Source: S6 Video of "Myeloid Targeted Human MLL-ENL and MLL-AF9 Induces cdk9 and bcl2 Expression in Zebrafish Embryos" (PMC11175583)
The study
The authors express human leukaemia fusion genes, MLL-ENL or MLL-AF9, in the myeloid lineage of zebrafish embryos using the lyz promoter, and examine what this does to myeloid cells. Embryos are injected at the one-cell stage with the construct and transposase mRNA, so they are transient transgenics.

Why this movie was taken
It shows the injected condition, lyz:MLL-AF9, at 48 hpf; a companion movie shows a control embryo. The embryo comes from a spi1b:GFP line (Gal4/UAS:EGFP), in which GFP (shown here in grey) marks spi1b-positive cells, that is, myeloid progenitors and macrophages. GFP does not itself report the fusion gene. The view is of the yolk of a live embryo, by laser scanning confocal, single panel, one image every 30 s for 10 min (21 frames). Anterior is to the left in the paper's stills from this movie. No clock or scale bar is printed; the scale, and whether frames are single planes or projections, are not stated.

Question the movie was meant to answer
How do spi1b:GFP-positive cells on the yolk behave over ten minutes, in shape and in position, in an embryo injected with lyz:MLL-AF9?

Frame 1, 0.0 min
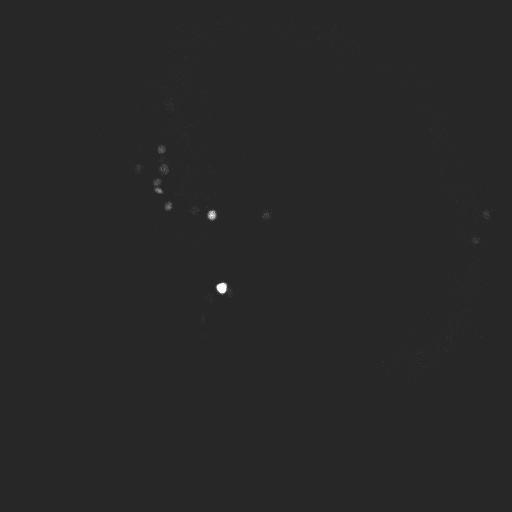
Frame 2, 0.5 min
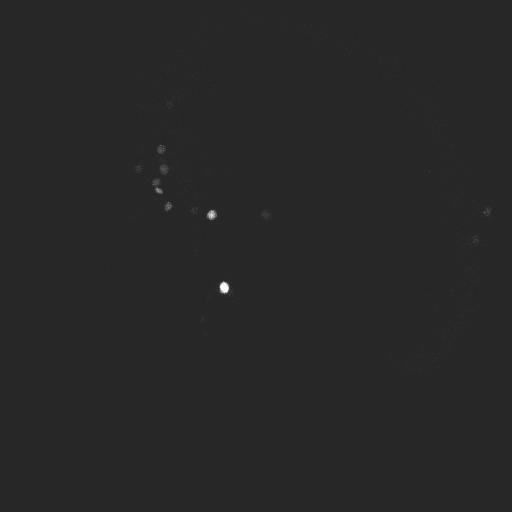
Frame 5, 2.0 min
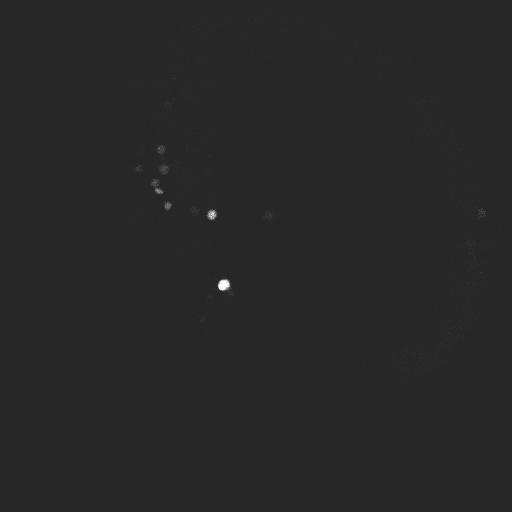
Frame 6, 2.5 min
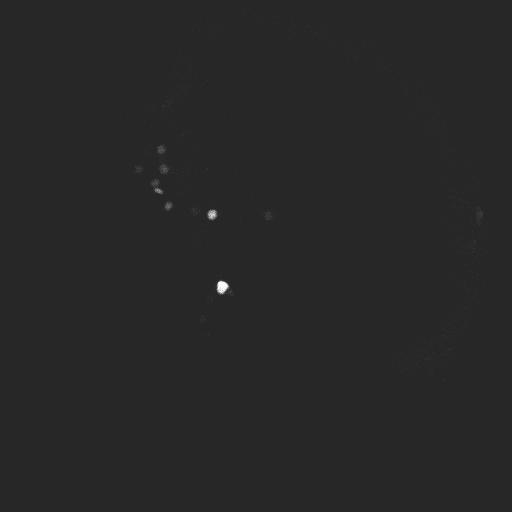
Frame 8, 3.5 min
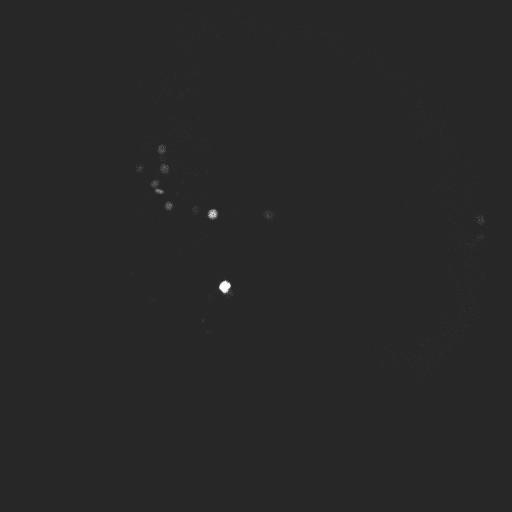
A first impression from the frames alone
Myeloid cells sit in single file along a curved path and are the same individuals for ten minutes. Seen: about seven rounded cells form a curved, one-cell-wide row, and every member can be recognised in all 21 frames, with displacement of only about a third of a diameter, mostly shared drift. Earlier notes: the companion control shows dozens of cells replaced from frame to frame. Inference: a single-file curve suggests an anatomical track, such as the margin of the yolk venous sinus (common cardinal vein), with cells stuck to its wall or in a stagnant channel. Retention, reduced flow or a different imaging depth could each explain the contrast with the control. The fusion's role is not shown.

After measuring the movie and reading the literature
Stationary myeloid cells lie along a curve
In one fish embryo injected with a leukaemia fusion gene, the seven myeloid cells of a curved row on the yolk all stayed in place for ten minutes, residence the paper already reports, and the curve is no tidier than scattered cells can give by chance.

First, what went against or could not be tested. Whether the row follows a vessel border cannot be tested: the movie has no vessel, erythrocyte or brightfield channel. Whether the row is more orderly than chance was tested and failed: seven-point chains as arc-like arise in 22.5% of 400 random ten-point layouts. Whether the residence recurs in other injected embryos cannot be tested, since this is the only such yolk movie.

The residence is real. All 7 of 7 row members are above background in 21 of 21 frames, the weakest at 7.7 grey levels against a background maximum of 1.54. In the control, 1 of 36 first-frame spots persists, and next-frame matching is 2-10% against 84-94% here. Five registered patches covering six members move 2.3-3.2 px in ten minutes, 83% of it shared, with cell diameters of 5-8 px. The first reader called this shared drift. The yolk rim, however, shows 0-1 px, so local tissue movement is equally possible; the rim is a weak reference. Neighbouring cells change shape and position, so the movie is not frozen.

The row depends on selection. An equally resident cell lies off it in all 21 frames, two members overlap, and one is elongated. Among the ten strongest control spots only 1 of 21 frames gives as good a chain, which favours order, but most of those frames gave no chain at all under the gap limit. The upper row lies near the faint anterior band of the yolk, so a border is not excluded.

The contrast with the control has more than one reading. Near-total turnover every 30 s suggests to me cells carried by blood and not crawling, because crawling myeloid cells should usually stay traceable; the scale is not stated, so this is an inference. The shared axis of control cells is weak support, since the few S6 elongated detections align similarly. The movies may thus compare flowing cells with settled ones. Equally, fixed embryos do show more spi1b cells on the yolk with either fusion, which supports some fusion effect in general, but not in these seven cells.

The source paper already says that a subset of cells stayed in place and prints the row at 0, 5 and 10 min in Fig 2N. Yolk macrophage retention is known in il34 mutants. The search was short and limited to openly licensed papers.

Verdict: observation confirmed for seven cells in one embryo; anatomical track undecided; residence already in the source. What is left is a caution: one moving control and one still embryo cannot establish a migration defect.

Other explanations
Numbers are not exclusive; more than one may hold.
1. Cells stuck along the margin of the common cardinal vein (about 10%). For: plausible region; shared movement of the row without clear rim movement would suit attachment to a common local tissue. Against: no vessel marker; arc fit radius 40 px against 211 px for the rim, members at 0.26-0.63 of rim radius (poor rim fit on the left); chance test above.
2. Fusion-caused loss of migration, the authors' reading (about 30% as a contributor). For: raised spi1b and mpeg cells on the yolk in fixed MLL-AF9 and MLL-ENL embryos, and MLL on the yolk at 30 hpf to 7 dpf. Against: one embryo per condition; GFP does not report the fusion; double positives are 47.1% of scored yolk cells for MLL/spi1b at 48 hpf in MLL-AF9, so the row cells may or may not carry it.
3. The two movies sample different populations or planes (about 60%). For: control turnover is near total in 30 s, and 313 elongated control cells share an axis (R 0.65), fitting blood-borne cells (inference). The yolk rim shows in S6 only. Against: raster-scan or mounting direction could also align shapes; S6 elongated detections have R 0.59 (n=49, repeated views of few cells), so the axis alone does not prove flow.
4. Weak local flow in the S6 embryo (about 20%). For: almost no convincing transient cells in S6; MLL-ENL heart rate lower than control. Against: S4, MLL-ENL, is titled as circulating, though flow in this embryo is undocumented.
5. Repeated frames or debris (under 3%). Against: frames differ; E and the large cell change.

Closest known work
Nearest: PMC11175583 (source, opened). Same cells, same residence, stills printed. Left as new: only the description of the row, a count (7 of 7 in 21 frames) and the caution about the control.
PMC6451432 (opened, passages): il34-mutant zebrafish in which yolk sac macrophages largely fail to leave the yolk. Same: myeloid cells kept on the yolk near 48 hpf. Differs: guidance-cue mutant, no oncogene, no row or ten-minute tracking in the passages read.
PMC5998191 (opened, word search): MLL-AF9 mRNA expands blood markers; no movement found.
PMC13323063 (opened, passages): MLL-AF9 zebrafish leukaemia; no yolk retention found.
PMC5758709 (not opened, abstract only): mouse yolk sac macrophage progenitors travel in blood.

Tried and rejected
Centroid tracking of the overlapping pair jumped (B1); replaced by patch registration and a fixed-disc presence test. First registration and arc-null scripts failed or returned nothing. 'Mostly shared drift' of the embryo was tested on the rim and not supported: 0-1 px there, -1 px in the row, with low sensitivity. Rim circle fit poor on the anterior side. Control top-10 chain test limited by the gap setting. S1 motion maps do not resolve the lateral yolk, so cannot place the vein. S3 and S4 show spots in the same places in frames 1 and 60, by eye, time base unknown.

